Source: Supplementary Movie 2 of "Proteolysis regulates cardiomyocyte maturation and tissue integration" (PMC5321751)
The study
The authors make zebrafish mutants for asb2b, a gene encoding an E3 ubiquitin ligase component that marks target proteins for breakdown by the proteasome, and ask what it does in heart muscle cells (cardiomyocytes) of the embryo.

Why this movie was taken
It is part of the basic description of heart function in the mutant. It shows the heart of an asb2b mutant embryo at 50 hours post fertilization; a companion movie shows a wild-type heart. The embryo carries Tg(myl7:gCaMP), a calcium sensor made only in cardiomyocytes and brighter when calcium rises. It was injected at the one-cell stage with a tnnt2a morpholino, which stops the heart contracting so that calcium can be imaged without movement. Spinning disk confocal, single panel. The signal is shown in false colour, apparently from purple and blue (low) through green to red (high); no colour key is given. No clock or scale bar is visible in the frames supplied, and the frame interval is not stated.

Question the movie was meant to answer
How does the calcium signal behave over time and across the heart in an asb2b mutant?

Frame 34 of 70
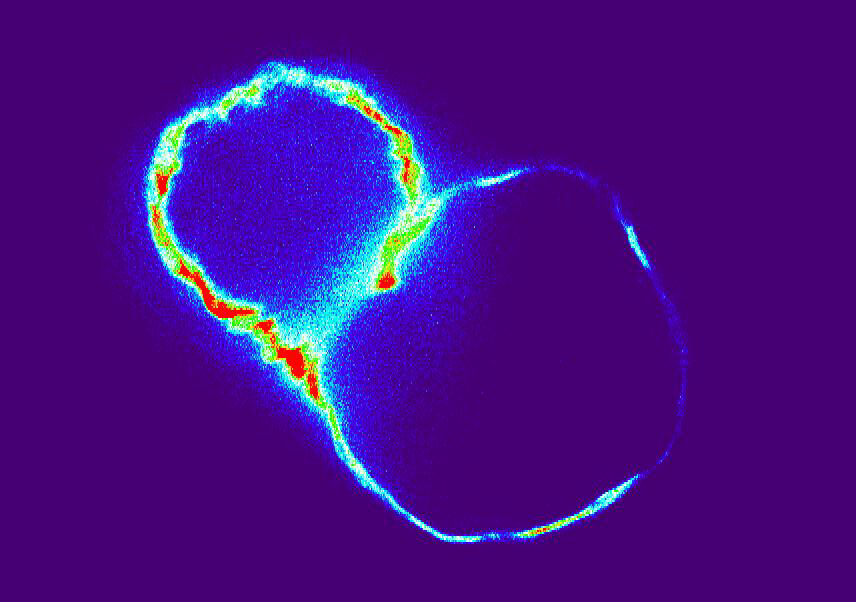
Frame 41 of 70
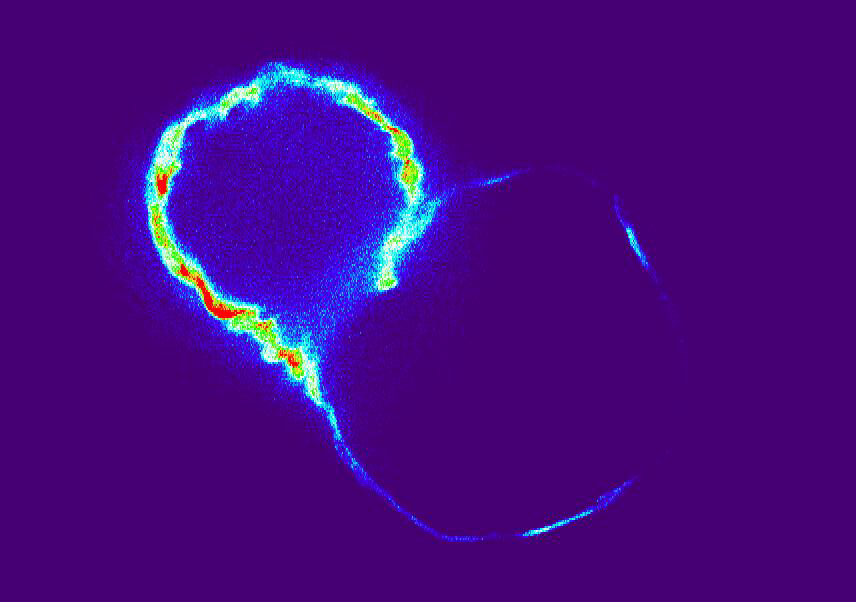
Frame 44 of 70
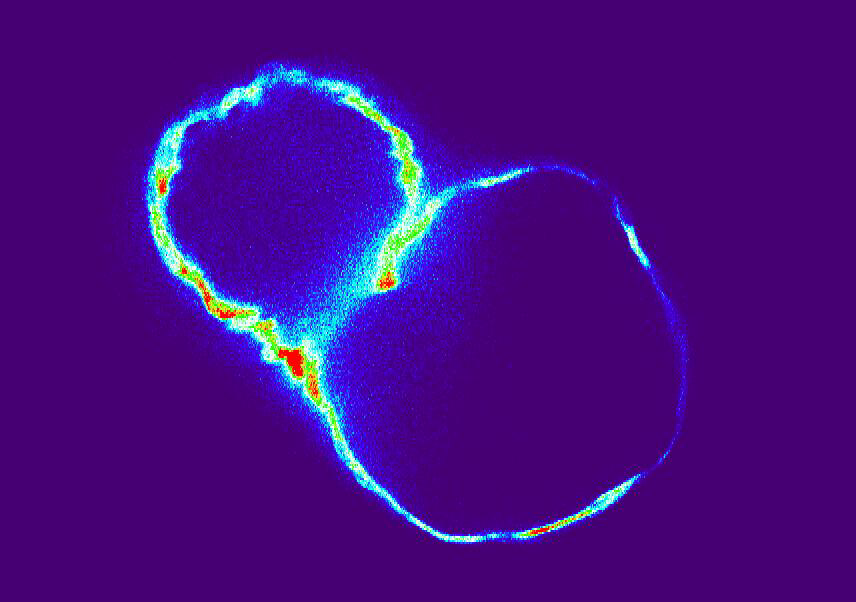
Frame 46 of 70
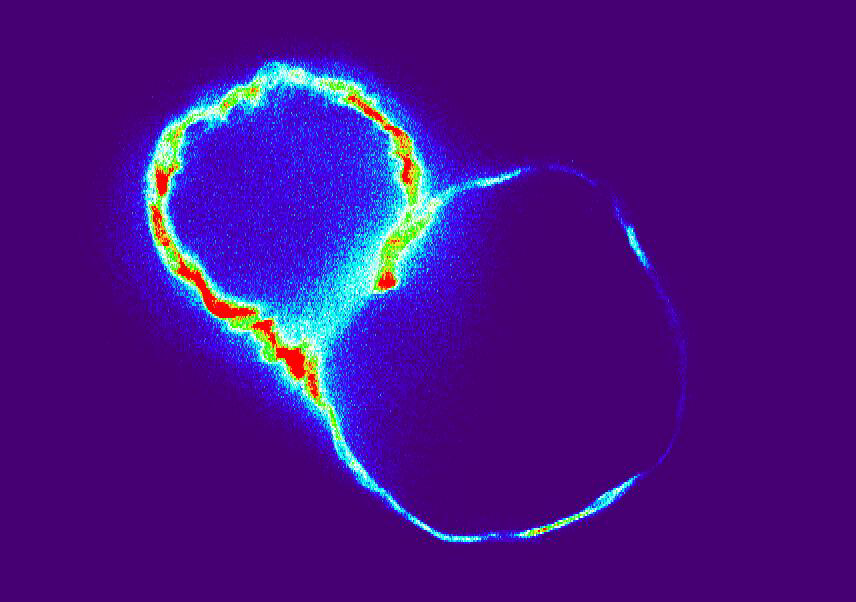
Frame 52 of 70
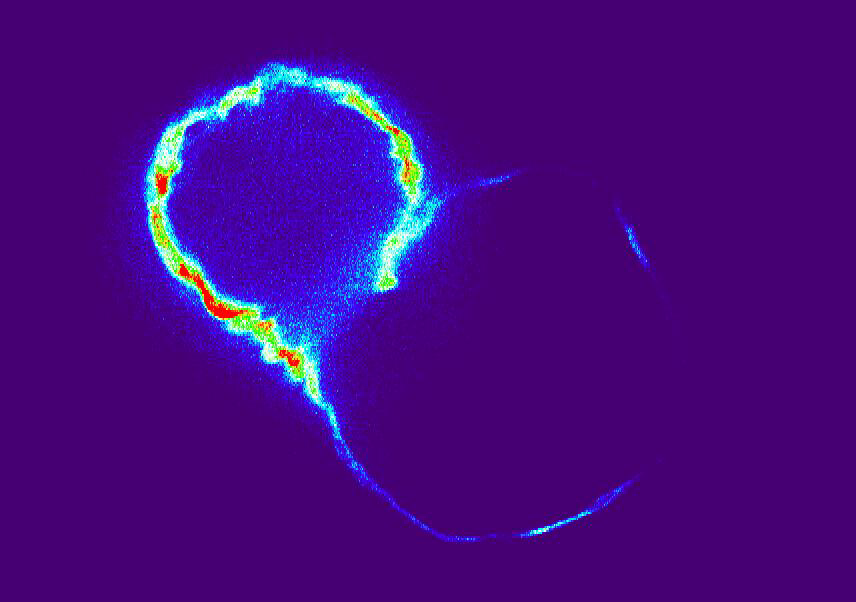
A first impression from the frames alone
The fold behaves like a two-leaf detour: base, then tip, then the ventricle beside the base. Seen: in beat 4 the fold base rises by frame 43, the tip climbs in frame 44, and the ventricular wall touching the base rises clearly only in frame 45. The tip is also ahead of that wall in frames 10, 32, 55 and 66. The base and this wall are neighbours, so direct coupling should activate the wall with the base. Inference: the fold is probably doubled myocardium, carrying the impulse down an atrial leaf and back up a ventricular leaf, with little coupling between the apposed leaves. Folding would then lengthen the path and add to slow canal conduction as a cause of the delay. Uniformly slow tissue without a detour remains possible, and the two leaves are not resolved here.

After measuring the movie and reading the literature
Heart impulse rounds a two-layered canal fold
In the one mutant zebrafish heart filmed, two walls about 20 pixels apart on either side of the fold between the chambers fire a quarter of a heartbeat apart, and this gap shrinks toward the fold's tip, as if the impulse runs down one side and back up the other.

The only muscular link between the chambers of an embryonic fish heart is the atrioventricular canal, which by 50 hours bends inward. The first reader proposed that the upper fold in this mutant heart is two apposed walls, with the impulse running in along one and back along the other.

What fails first. The claim that folding adds to the delay is not supported: the opposite canal wall, with no comparable fold, takes about 2.1 frames against 2.8, and both routes reach the ventricle within about 0.3 frame; wild type, with a shallower spur, has a similar delay. Junctions between the leaves, and the route in three dimensions, cannot be tested here.

The order of events is real. In beat 4 the atrial leaf rises by frame 43, the tip in 44, and the ventricular wall beside the base from 45. The tip leads that wall in 6 of 6 upstrokes. Seven sites down the atrial side and up the ventricular side fire in sequence, each neighbouring pair in 5 of 5 beats except the last, 4 of 5.

Near the base the leaves can be resolved: two walls about 20 pixels apart, activated nearly 2.9 frames apart, a quarter of the 11.3-frame beat. The step is present in 5 of 5 beats at 6 of 6 levels and shrinks toward the tip, as a hairpin predicts. Prompt spread across the crease is therefore excluded near the base, in this plane.

Several measurements blur the picture. A denser trace is out of order where the leaves merge. Out-of-focus light beside the fold has almost the same timing as the ventricular side; subtracting it keeps the main order but raises the scatter, and one site falls out of sequence. The ventricular wall beyond the fold shows no consistent base-first order, so entry from elsewhere on the ring remains possible. A second colour conversion disagrees on the atrial side and at the last step.

The best explanation remains one continuous folded sheet of slow canal muscle, about 75% likely. Weak coupling is inferred; the leaves may simply not touch. Wild type shows the coarse base-tip-wall order in 5 of 5 beats of one heart, so nothing here points to a mutant defect.

The source paper reports no obvious change in calcium excitation; the figures and supplement pages viewed hold no calcium data. Chi et al. established slow canal conduction at this stage and Weber et al. mapped it cell by cell. What is left is the timing of the two sides of the fold in one heart: a tidy, modest example of known biology.

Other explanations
1. Optical mixing of early atrial, intermediate canal-ring and late ventricular light. For: haze times match the ventricular side of the fold; merged-zone sites are out of sequence. Against: a 2.9-frame step between two resolved walls cannot be made by blur, and the order survives haze subtraction at the main sites, with larger scatter. It could explain part of the shrinking step and the lower gradient. As the whole cause of the return gradient: about 0.12.
2. Ventricle entered elsewhere on the canal ring, outside this plane, and the ventricular leaf fired from there. For: no consistent base-first order in the ventricular wall. Against: the leaf fires progressively from tip side to base. About 0.1.
3. Single-layered slow ridge with no detour. Against: two walls and a step across the fold. About 0.05. Slow canal tissue itself is required by the favoured reading too.
4. Clipping makes the tip look early. Against: unclipped flanks still lead the ventricular leaf and base. About 0.02.
5. Mutant coupling defect. Against: wild type shows the same coarse order, 5 of 5 beats in one heart; junction genes near normal in mutants. The two-leaf step could not be compared with wild type, so not fully excluded; below 0.05.

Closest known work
Nearest: PMC2430899 (Chi 2008; passages opened). Same gCaMP line, 36-48 hpf; calcium wave slows dramatically at the AV canal; AV cells turn trapezoidal by apical constriction and form an elongated ring; schematic numbers the activation sequence. Left as new: timing the two sides of the inward fold separately.
PMC5747520 (Weber 2017; passages opened): cell-by-cell 3D calcium mapping at 36-52 hpf in tnnt2a morphants at 2.5 ms; slow AVC conduction per cell and per distance. A curved cell network is already the working model; no step across apposed leaves in the passages read. Their data could probably test this.
PMC4161048 (passages opened): AP spreads slowly across the canal; no fold found in the passages returned.
PMC8558220 (passages opened): low-conductance connexins enriched in the canal; no fold found in the passages returned.
PMC7895799 (passages opened): adult trout AV muscle is a ring or tube isolated by connective tissue, the sole route between chambers; same principle, no wave tracking there.

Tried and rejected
Repeated or spliced frames and obvious drift: none found. Saturation: real, clipped pixels excluded. Colour-node spacing: negligible effect. RGB projection: disagrees on the atrial side and at the ventricular base. Haze subtraction: main order kept, scatter up, one site out of sequence. Base-first spread in the ventricle: not found. Fold as a cause of extra delay: not supported.

